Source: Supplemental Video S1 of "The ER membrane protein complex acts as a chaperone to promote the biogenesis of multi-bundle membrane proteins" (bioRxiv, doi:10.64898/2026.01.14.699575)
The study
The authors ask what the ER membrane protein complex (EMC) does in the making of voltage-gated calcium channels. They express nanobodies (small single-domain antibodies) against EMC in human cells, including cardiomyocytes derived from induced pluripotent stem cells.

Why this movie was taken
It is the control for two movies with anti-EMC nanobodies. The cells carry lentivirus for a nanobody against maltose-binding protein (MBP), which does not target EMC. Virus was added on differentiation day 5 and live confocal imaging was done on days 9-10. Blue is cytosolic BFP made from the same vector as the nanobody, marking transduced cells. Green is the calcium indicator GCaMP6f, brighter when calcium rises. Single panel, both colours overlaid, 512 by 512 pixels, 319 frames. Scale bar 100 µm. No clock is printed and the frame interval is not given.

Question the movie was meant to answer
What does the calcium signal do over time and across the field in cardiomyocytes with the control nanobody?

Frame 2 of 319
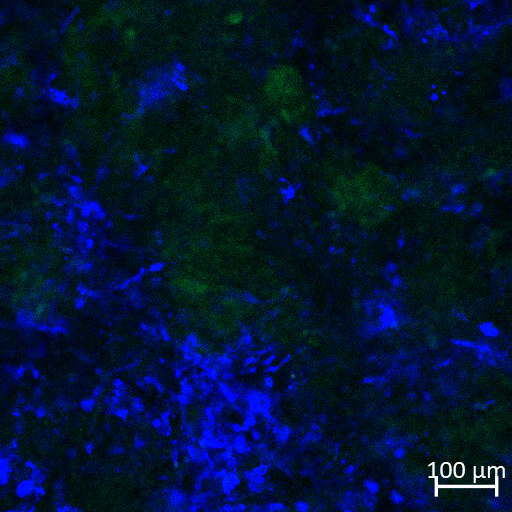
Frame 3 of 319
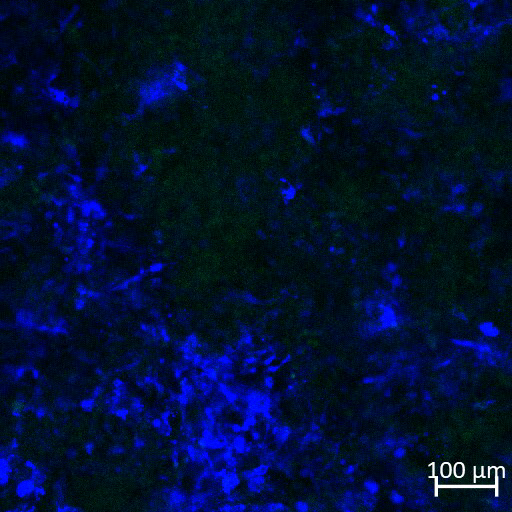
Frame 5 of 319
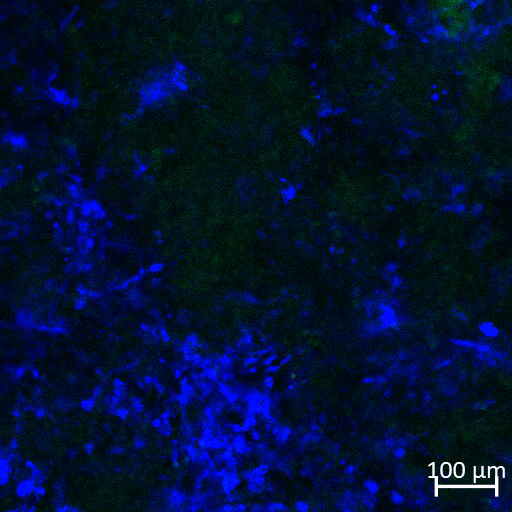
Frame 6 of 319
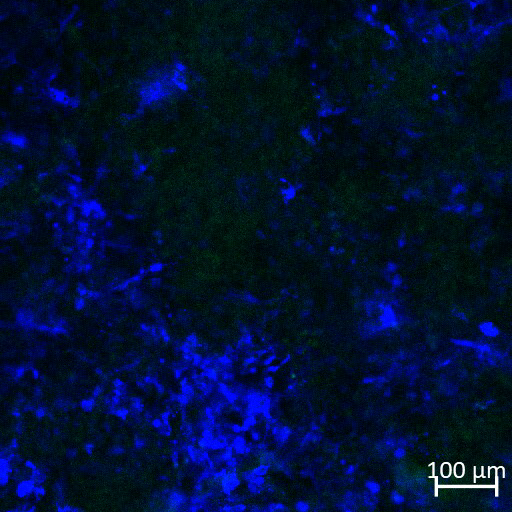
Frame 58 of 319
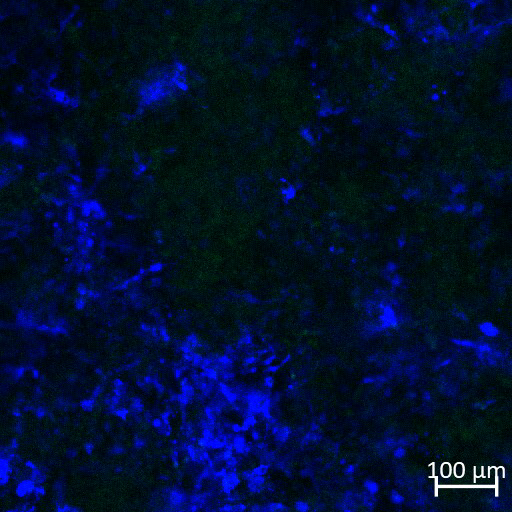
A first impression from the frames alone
Areas brightest in BFP contain the fewest calcium responses even with the control nanobody. Seen: the dense BFP cluster and the bright patch at upper left stay largely silent in frames where nearby BFP-poor clusters fire strongly (19, 182, 255). The MBP nanobody should not target EMC. Inference: non-muscle cells may take up or express the vector more strongly, indicator may be low there, or heavy expression may itself impair the cells. Any of these could bias a comparison in which BFP is used to mark nanobody-expressing cardiomyocytes.

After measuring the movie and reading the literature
Brightest virus-marked heart-culture areas often stay calcium-silent
In one control heart-cell field, the brightest quarter of virus-marked objects fired calcium beats less often (23 of 78) than the dimmer half (83 of 156), and the silent bright tissue was mostly pulled by its neighbours rather than contracting, but the cells' identity and the cause are untested.

What is missing comes first. There is one control field, no cardiac marker, no BFP-only or untransduced culture, and no depth. The anti-EMC movies fire over under 1% of their area, so they cannot test the relation.

What is seen: the culture is a patchwork of firing and silent tissue. Of 312 cell-like BFP objects, 142 beat. The brightest quarter beats less often, 23 of 78, than the dimmer half, 83 of 156 (difference -0.24, CI -0.39 to -0.08). By area, tissue with BFP above 80 is active over 23%, against 45% below 30 (ratio 0.52, CI 0.35-0.73).

What went against it: shifting object positions over the activity map gives p 0.20 for correlation and 0.058 for the brightest 140. Normalising to baseline moves the area ratio to 0.73, CI 0.51-1.01. Silence is also the commonest state at low BFP, which supplies 45% of the silent area against 15% from BFP-bright tissue. Only 13 firing patches exceed 200 pixels, one of them dominant. And the dense cluster is not wholly silent: a Y-shaped structure and a spot inside it fire, the Y in step with lower-right tissue. Frames 19, 182 and 255 catch another phase.

Are the silent blue areas contracting with a weak indicator? All 30 silent BFP-bright tiles move with the beat, so motion alone is no test. The sign of strain is better. In central events firing tissue contracts on average, while silent BFP-bright tissue is stretched on average, with 40% of its area in the contracting sign, and 27% in the cluster core. The sign is noisy and, one frame later, ambiguous. It favours passive tissue.

The likeliest explanation is that much of this tissue is non-muscle or immature. Cells were reseeded and transduced on day 5 with a ubiquitous promoter, and no purification or cardiac marker is described for imaging. That is inference. Vector burden stays open: beating objects in the brightest quarter have lower dF/F0, 0.79 against 1.02 (n = 23 and 83, p 0.02 without spatial correction), although resting green is lower there too and some area cuts show no difference.

The paper does not plot BFP level against response. Fig. 4C gives about 76% beating among 'BFP+ and GCaMP+' cells, with 'GCaMP+' undefined. My 46% uses other ROIs and one field, so it is a question, not a contradiction. Nearest opened work, PMC2662416, already shows ubiquitous lentiviral reporters marking all lineages. What is left is a modest caution: test BFP against transients in troponin-positive single cells.

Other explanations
1. Chance layout of a few patches. FOR: position null p 0.06-0.20 for objects, 13 patches with one dominant, one field. AGAINST: area-level p 0.002-0.04, bootstraps exclude zero. About 0.2.
2. Heavy vector/BFP/nanobody expression weakens or silences cardiomyocytes. FOR: direction; beating objects in the brightest quarter have lower dF/F0 (0.79, n=23, vs 1.02, n=83; p 0.02 without spatial correction), and several area cuts agree (0.97 vs 1.17; 1.39 vs 1.59). AGAINST: 23 of 78 bright objects still beat; at the amp >8 and >12 cuts dF/F0 is equal (1.21 vs 1.25; 1.56 vs 1.52). Fits lower fluorescence in bright cells too. About 0.13.
3. Weak indicator, thickness or focal plane hides transients. FOR: resting green about 20% lower at high BFP, firing or silent; 10.9 vs 12.6 in beating objects; normalising weakens the ratio. AGAINST: silent bright tissue mostly stretches rather than contracts. Contributes to size; as sole cause about 0.08.
4. Saturation or bleed-through: below 0.04.

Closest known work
Nearest opened: PMC2662416 (passages): lentiviral reporters in human ESC lines and derived cardiomyocytes; expression varies in mixed populations, ubiquitous reporters follow derivatives 'regardless of lineage', selection removes non-cardiomyocytes. Same: a ubiquitous vector marks more than cardiomyocytes. Left as new here: only a reporter-level versus calcium-activity map in one control field.
PMC6438583 (passages): rat monolayers with many non-conducting cells still conduct. Same: mixed firing and silent tissue. Differs: no virus marker.
PMC5897327 (passages): rhesus iPSC cardiomyocytes with AAVS1 calcium sensors, >85% pure by day 10, synchronous regions. Differs: no marker, no silent half-field.
PMC1762387 (passages): EGFP inhibits polyubiquitination, and cites GFP-linked actin-myosin impairment and cardiomyopathy. Supports rival 2 in kind; not BFP.
Searches for preferential lentiviral marking of non-myocytes found no direct match. Huebsch 2015 was not found or opened.

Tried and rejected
'Near-equal dF/F0 whatever the BFP' (my first reading): withdrawn, it depends on the cut and objects show 0.79 vs 1.02. 'All-or-none' firing: narrowed; log amplitude/F0 has a sharp silent mode but a broad continuous active tail. Motion locked to calcium as a sign of contraction: rejected, 68 of 68 BFP-poor and 30 of 30 BFP-bright silent tiles move too; hence the divergence test. Wholly silent cluster: rejected. Cluster alone drives the effect: rejected. S3 bright cells more active: bleaching. Amplitude rule in S3 (45% 'beating' vs 1.8% by peaks): rejected.

